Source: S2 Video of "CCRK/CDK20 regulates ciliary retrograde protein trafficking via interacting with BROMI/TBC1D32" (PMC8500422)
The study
The authors disrupt the CCRK gene by CRISPR/Cas9 in human hTERT-RPE1 cells, compare the cells with control and ICK-knockout cells, and test what CCRK and its binding partner BROMI/TBC1D32 do in protein trafficking in primary cilia.

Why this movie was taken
It is one of two live recordings of CCRK-knockout cells (line #CCRK-2-4), complementing images of fixed, immunostained cells. The cells stably express ARL13B(ΔGD)-EGFP (green); ARL13B is used in the paper as a marker of the ciliary membrane. They were serum-starved for 24 h before imaging; serum starvation is used to induce cilia. Single panel, confocal laser-scanning microscope, one image every 5 min according to the methods; the printed clock runs from 0.2 to 300.2 min. The scale bar has no label in the frames; the matching figure gives 5 µm. No control cell is shown in this movie.

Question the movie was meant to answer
In living cells without CCRK, does the labelled ciliary membrane change over about five hours, and if so, how, where along the cilium and when?

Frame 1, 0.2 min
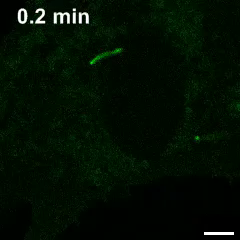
These serum-starved RPE1 cells have left the cycle and built primary cilia: single antennae in which a microtubule axoneme grows from the mother centriole inside a specialised membrane. Intraflagellar transport (IFT) trains carry cargo to the tip, where they are remodelled and return. In other work, CCRK activates the kinase ICK, which helps trains turn around at the tip; losing either kinase often lengthens cilia and leaves proteins stranded there. The movie asks whether, without CCRK, the ciliary membrane stays stable or changes, and where.

ARL13B(ΔGD)-EGFP, which lacks the GTPase domain and so probably disturbs the cilium less than full-length ARL13B, reports that membrane. At the start, one cell carries a gently curved cilium about 6 µm long, lying beside and partly over the unlabelled nucleus. Its membrane is continuously labelled and fairly even in width, with no obvious bulge or detached piece. Both ends are slightly brighter, so without a basal-body marker base and tip cannot be assigned. Across the nucleus, a bright spot with a faint streak about 5 µm long is probably a second cilium partly out of the focal plane, though a swelling on a thin cilium is possible. Weak cytoplasmic reporter outlines the cell bodies. One frame, without a control, cannot show abnormal length.

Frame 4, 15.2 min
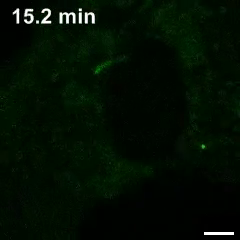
The cilium has most likely tilted relative to the optical section rather than shortened. Its half overlying the nucleus dims stepwise from 5 to 15 min, while the half beside the nucleus stays labelled. A faint trace still continues the same curve, so the detectable membrane still spans about 6 µm. Axoneme disassembly should draw the end inward, and shedding should leave a gap or a free fragment; neither appears. Selective loss of ARL13B from that half is possible, but tilting fits better, because the trace keeps its full length. The nuclear edge stays about equally sharp, so the whole cell has not clearly changed focus; the cilium itself has probably tipped. A primary cilium projects from the cell surface, so a small tilt or cell movement can carry one half out of a thin confocal section.

The second structure behaves similarly: its streak fades almost completely while the bright spot persists, consistent with a cilium crossing the section, although a swelling remains possible. So far there is no clear membrane remodelling without CCRK.

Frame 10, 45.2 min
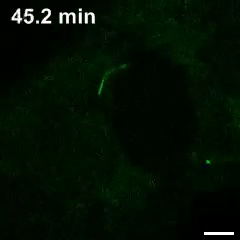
The cilium bends and turns more fully into the optical section, with no sign that it is losing membrane. The half over the nucleus becomes distinctly labelled again by 45 min, which supports the earlier reading that it had tilted out of focus rather than lost ARL13B or disassembled. The labelled membrane now spans roughly 7 µm. The small gain over 6 µm could come from lying flatter, so it does not establish growth.

Between 20 and 45 min the end beside the nucleus swings progressively along the nuclear edge, turning a gentle curve into a marked bend near mid-length. The nucleus and the second spot drift the same way, but this end moves farther, so cell movement alone does not account for it. Primary cilia generally lack motile machinery, so the bending is probably passive, driven by cell-surface movement or fluid. The more mobile end may be the tip, though the base can also move.

ARL13B(ΔGD)-EGFP still shows no bulge, gap or released fragment. The second spot persists, apart from a brief dimming near 35 min.

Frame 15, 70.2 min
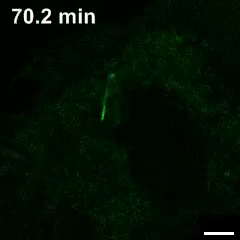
The cilium may be starting to remodel its membrane at one end: the end near the nucleus gathers ARL13B(ΔGD)-EGFP into a rounded knob wider than the shaft. The knob appears at 50 min, is clearest at 55 to 60 min and dims by 65 to 70 min. One possibility is tip swelling, because in other work losing CCRK or ICK leaves IFT material and membrane proteins stranded at tips. An end turned upward along the optical axis could also look like a bright spot.

The link to the shaft thins at 60 min and is barely visible at 65 min, but the knob again sits in line with the shaft at 70 min, so release is not shown. If the knob is a tip swelling, the tip is this end, which weakens the earlier suggestion that the more mobile end is the tip.

The shaft meanwhile straightens as the nucleus moves away. Total labelled length stays near 7.5 µm, arguing against net growth or disassembly. The second spot flickers and drifts, and remains ambiguous.

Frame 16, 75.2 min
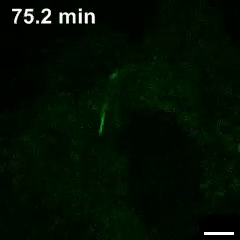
The cilium is probably pinching off its knobbed end, though a dim strand still seems to join the two. The nucleus moves away by roughly 4 µm and the end of the shaft far from the knob by just over 2 µm, but the ARL13B(ΔGD)-EGFP knob stays almost where it was, now drawn out to about 1.5 µm. It lies some 4.5–5 µm beyond the bright part of the shaft. A weak label continues from the shaft for another 2 µm or so in line with the knob and fades to barely above the cytoplasm before reaching it.

The overall span jumps from about 8 to 10–11 µm in 5 min, too fast for axoneme growth, while the bright shaft stays near 5 µm. Stretching and thinning of membrane behind a swollen tip that does not follow the cell fits best. That would make this end the tip and the opposite end, moving with the cell, the base. In other work, cilia shed tip membrane by actin-dependent ectocytosis, sometimes when cargo cannot be retrieved (PMC11724091); whether that acts here is a guess. The lagging knob also weakens the upturned-end explanation.

Scission is not yet shown; only loss of the strand and continued separation would support it. The second spot is no longer clearly identifiable.

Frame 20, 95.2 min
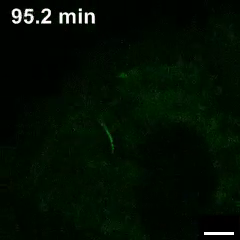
The cilium now looks physically separated from its former knobbed end. The weak strand is still detectable at 80 min but not from 85 min on, and the gap widens from about 5 µm to roughly 8 µm by 90 min, then changes little. The nucleus and shaft keep moving away while the knob lags at the faint cytoplasmic margin.

The shaft, nearly straight until 80 min, curves and swings from 85 min so that it no longer points at the knob. A taut tether should hold that alignment, so this and the vanished strand favour scission at about 80 to 85 min, although an out-of-focus strand cannot be excluded. A faint dot in the gap at 85 min is gone by 90 min and is too weak to call a remnant.

The remaining bright shaft keeps a continuous ARL13B(ΔGD)-EGFP membrane about 4–5 µm long, so the loss was probably local, without wholesale disassembly. No new swelling is clear at its end.

By 80 to 85 min a weak streak runs from the knob along the cell edge. The released piece may be stuck there, but a folded cell margin could contribute to this signal, which weakens its identity as purely ciliary membrane.

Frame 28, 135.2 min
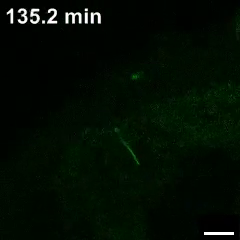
The cilium has probably begun a second cycle of tip swelling at the end where the first knob was lost. A small ARL13B(ΔGD)-EGFP spot becomes distinct beyond that end at 110 min, only about 25 min after the first piece separated. It stays with the cilium through 125 min as the cell moves, and at 130 and 135 min it clearly caps the end as a rounded bulb joined by a thinner, dimmer stretch. A repeat at the same end supports calling it the tip. It would fit membrane and cargo accumulating there when IFT turnaround is impaired without CCRK, though neither IFT nor cargo is visible here.

The distance from base to bulb is already about 7 µm at 110 min and is still about 7 µm at 135 min. The cilium has therefore not grown over this time; the dim distal stretch has become easier to see. The bright shaft, about 5 µm, is only part of the labelled cilium.

The first knob persists about 9 µm away, drifting slowly. The brighter cytoplasm has withdrawn from it, so a folded cell margin is now less likely and a released membrane piece more likely. The new bulb has not detached.

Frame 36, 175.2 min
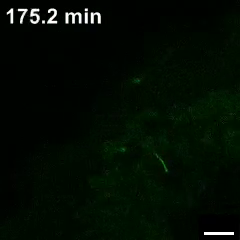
The cilium has probably shed a second piece of tip membrane, about 80 min after the first, from the same end. The bulb at first travels with the shaft. A gap of about 2 µm at 140 min holds dim label and closes again by 150 to 155 min, so one dark link is not scission. From 160 min the bulb stays nearly still while the shaft moves on, and the gap widens from roughly 2 to over 5 µm by 175 min. Only marginal label bridges it at 165 min and none is detectable by 175 min. The shaft no longer points at the bulb, making a taut tether unlikely, though a slack or out-of-focus strand could remain.

Repeated loss here strengthens the assignment of this end as the tip. It fits membrane and cargo accumulating when IFT turnaround fails without CCRK, then being cut off; cargo and any actin involvement are unseen.

The remaining shaft shows about 4 µm of ARL13B(ΔGD)-EGFP label, against about 6.5 µm for shaft and bulb together at 155 min. Part of that is the lost bulb and its thin neck, but a dim distal end may also have tilted out of focus. The first released piece persists, fainter and nearly stationary.

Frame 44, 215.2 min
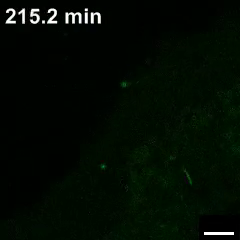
The second piece now behaves as membrane truly free of the cilium. It drifts about 4 µm toward the free cell margin, mostly by 205 min, while the shaft travels a similar distance the other way, widening the gap from about 5 to 13 µm. The first piece also shifts about 2.4 µm outward between 195 and 215 min. Pieces fixed to the substrate should not move this way, so at this stage they are probably carried by the thin cell margin or loosely tethered. Both persist as compact ARL13B-bearing remnants as the brighter cytoplasm withdraws.

The cilium may be entering a third cycle at the same end. Its shaft spans 4–5 µm until 205 min, and at 200 min the distal end looks slightly thickened. By 210 min the continuous label is only about 3 µm, and a faint spot sits just where the tip was at 205 min, about 2 µm beyond the shaft. At 215 min it lies roughly 2.5 µm away, with no label detectable between. The spot is therefore probably the former tip left behind by a thinning or breaking distal membrane. An earlier gap closed again and a tilted, out-of-focus segment could link them, so a third scission is not shown.

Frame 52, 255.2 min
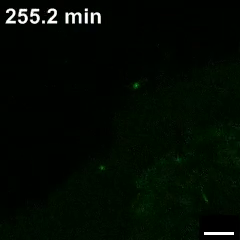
The cilium has probably shed a third tip piece. The spot holds its place within about 1 µm from 215 to 240 min while the base of the shaft moves on by roughly 2 µm, so the piece already lags before any wide gap opens. Until 230 min it lies about 2.5 µm beyond the distal end, and at 235 min a faint, curved extension of the shaft points toward it. The shaft then spans about 4 µm, so its earlier shortness partly reflected a dim or out-of-focus distal segment. A dim tail is still present at 245 min, but by 255 min a gap of 6–7 µm separates shaft and spot. The spot is weak between 235 and 250 min, so its identity at 255 min, and therefore this scission, is less secure than the earlier two.

The remaining ARL13B(ΔGD)-EGFP label is dim and only about 2 µm long. Repeated tip loss may be shortening the ciliary membrane. The shed pieces do not dim over the same period, so general bleaching is not the cause, but the cilium could be tilting or leaving the focal plane.

Both older pieces persist. The second hardly moves, while the first returns about 2 µm toward the cell by 230 min, retracing its earlier outward shift; it is perhaps loosely attached to the thin, withdrawing margin.

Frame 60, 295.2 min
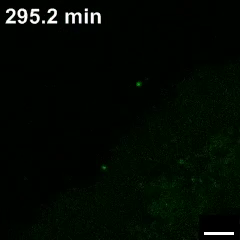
The third spot now behaves more like a shed tip piece, making that scission more secure. Between 255 and 295 min it flickers but stays within about 1 µm of its place, while the last faint trace of the shaft lies about 8–9 µm away by 270 to 275 min, up from 6–7 µm. The exposures at 285 and 290 min are dark, so nothing can be said about the system at those times.

The cilium itself can no longer be followed. Its ARL13B(ΔGD)-EGFP label is barely detectable at 260 min, reappears weakly at 265 to 275 min and is not identifiable afterwards. Complete resorption is possible, but tilting or leaving the focal plane is at least as likely. It was also last seen within about 1 µm of the masked scale-bar corner and moving toward it, so it may simply be hidden.

The first two pieces persist as compact dots. The cell margin withdraws past the first, leaving it several micrometres outside, and reaches the second, which wobbles by about 1 µm without following. Both are therefore probably stuck to the substrate by now, which weakens the earlier suggestion that the cell margin was drawing one along.

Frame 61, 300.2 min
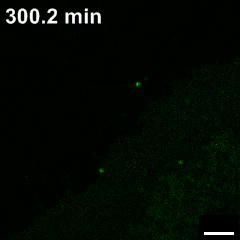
The system shows no new event in these last 5 min: all three ARL13B(ΔGD)-EGFP pieces persist as compact dots. The first and third stay in place, and the second shifts about 0.7 µm, within its earlier wobble, which fits loose attachment to the substrate. The third is again distinct at the same place, supporting a real membrane remnant, although a cytoplasmic vesicle under the cell outline is not excluded. The parent cilium is still not identifiable, so its final length, or whether it was resorbed, remains unknown.

Over five hours, this CCRK-knockout cilium most likely swelled and lost membrane from one end, probably the tip. The first piece separated at about 80–85 min and the second at 160–175 min; the third began to lag at 210 min and was clearly apart by 255 min, and is the least secure. Tip accumulation from impaired IFT turnaround, followed by scission, would explain the repetition, but IFT, cargo and actin are unseen. With one cilium and no control, the movie cannot show that CCRK loss caused the shedding.

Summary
The serum-starved RPE1 cell carries a primary cilium, a microtubule axoneme in its own membrane, reported here by ARL13B(ΔGD)-EGFP. In other work, CCRK activates ICK, which helps IFT trains turn around at the tip; IFT proteins accumulate at the tips of Ick-deficient cilia (PMC11412320).

The cilium starts as an even, curved membrane about 6 µm long. Early dimming and bending are best explained by tilting and passive movement. At 50–60 min one end, probably the tip, swells into a knob. At 75–80 min the knob stays behind on a dim, stretched strand while the cell moves on; from 85 min no strand is detectable. A second bulb is visible from 110 min, about 7 µm from the base, clearly caps the end at 130–135 min and separates at 160–175 min. At 210 min a third spot is left where the tip had been, and it is clearly apart by 255 min. The bright shaft falls from 4–5 µm after the first loss to about 2 µm at 255 min, then is lost from view after 275 min. All three pieces remain at 300 min; exposures at 285–290 min and after 300 min are dark.

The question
Yes, the labelled membrane changes: it most likely swells and is shed repeatedly from one end, probably the tip. The movie answers this partly. The first two losses are well supported: the knob at 50–70 min, its strand at 75–80 min and the unlabelled gap from 85 min; then the bulb at 110–155 min and the gap widening from 2 to over 5 µm at 160–175 min. The third, between 210 and 255 min, is less secure. An out-of-focus tether is not strictly excluded, the tip is inferred without a base marker, and the cilium's final state is unknown. In the companion recording of the same knockout line, another cilium has a bulb at one end from the start and leaves it behind from about 2 h, so the behaviour is not unique to this cell. Neither recording is a control. Tip vesicles are reported from ICK-knockout RPE1 cells, but ciliary vesicles are also reported from RPE1 without that knockout (PMC9438925), so these movies cannot tie shedding to CCRK loss.

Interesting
1. Swelling comes well before release: the first knob is visible about 30 min before it separates, the second about 50 min, and the second appears only about 25 min after the first is lost. In all three cases the piece lags as the cell moves on. The tip may refill quickly, with traction on a tip stuck outside the cell finishing the scission. Confidence is low, with three events. Tracking many cilia in confined and migrating cells, with F-actin and IFT reporters, would separate these.

2. Shed pieces stay compact to the end, the first for over 210 min. The first two move 2–4 µm while near the thin cell margin, then settle to within about 1 µm, the first even after the margin has withdrawn past it. They are probably extracellular membrane that ends up bound to the substrate; confidence is moderate for the first two, low for the third. A membrane-impermeant surface label and correlative electron microscopy would test this.

3. The base-to-bulb distance stays near 7 µm from 110 to 140 min, so the cilium did not lengthen between the first two losses, and its label then shortens and dims. The shed pieces do not dim, so uniform bleaching is unlikely. Membrane supply may not keep up, the axoneme may shorten, or the cilium may leave the focal plane. Confidence is low because tilt matters. Z-stacks with basal-body and axoneme markers would decide.

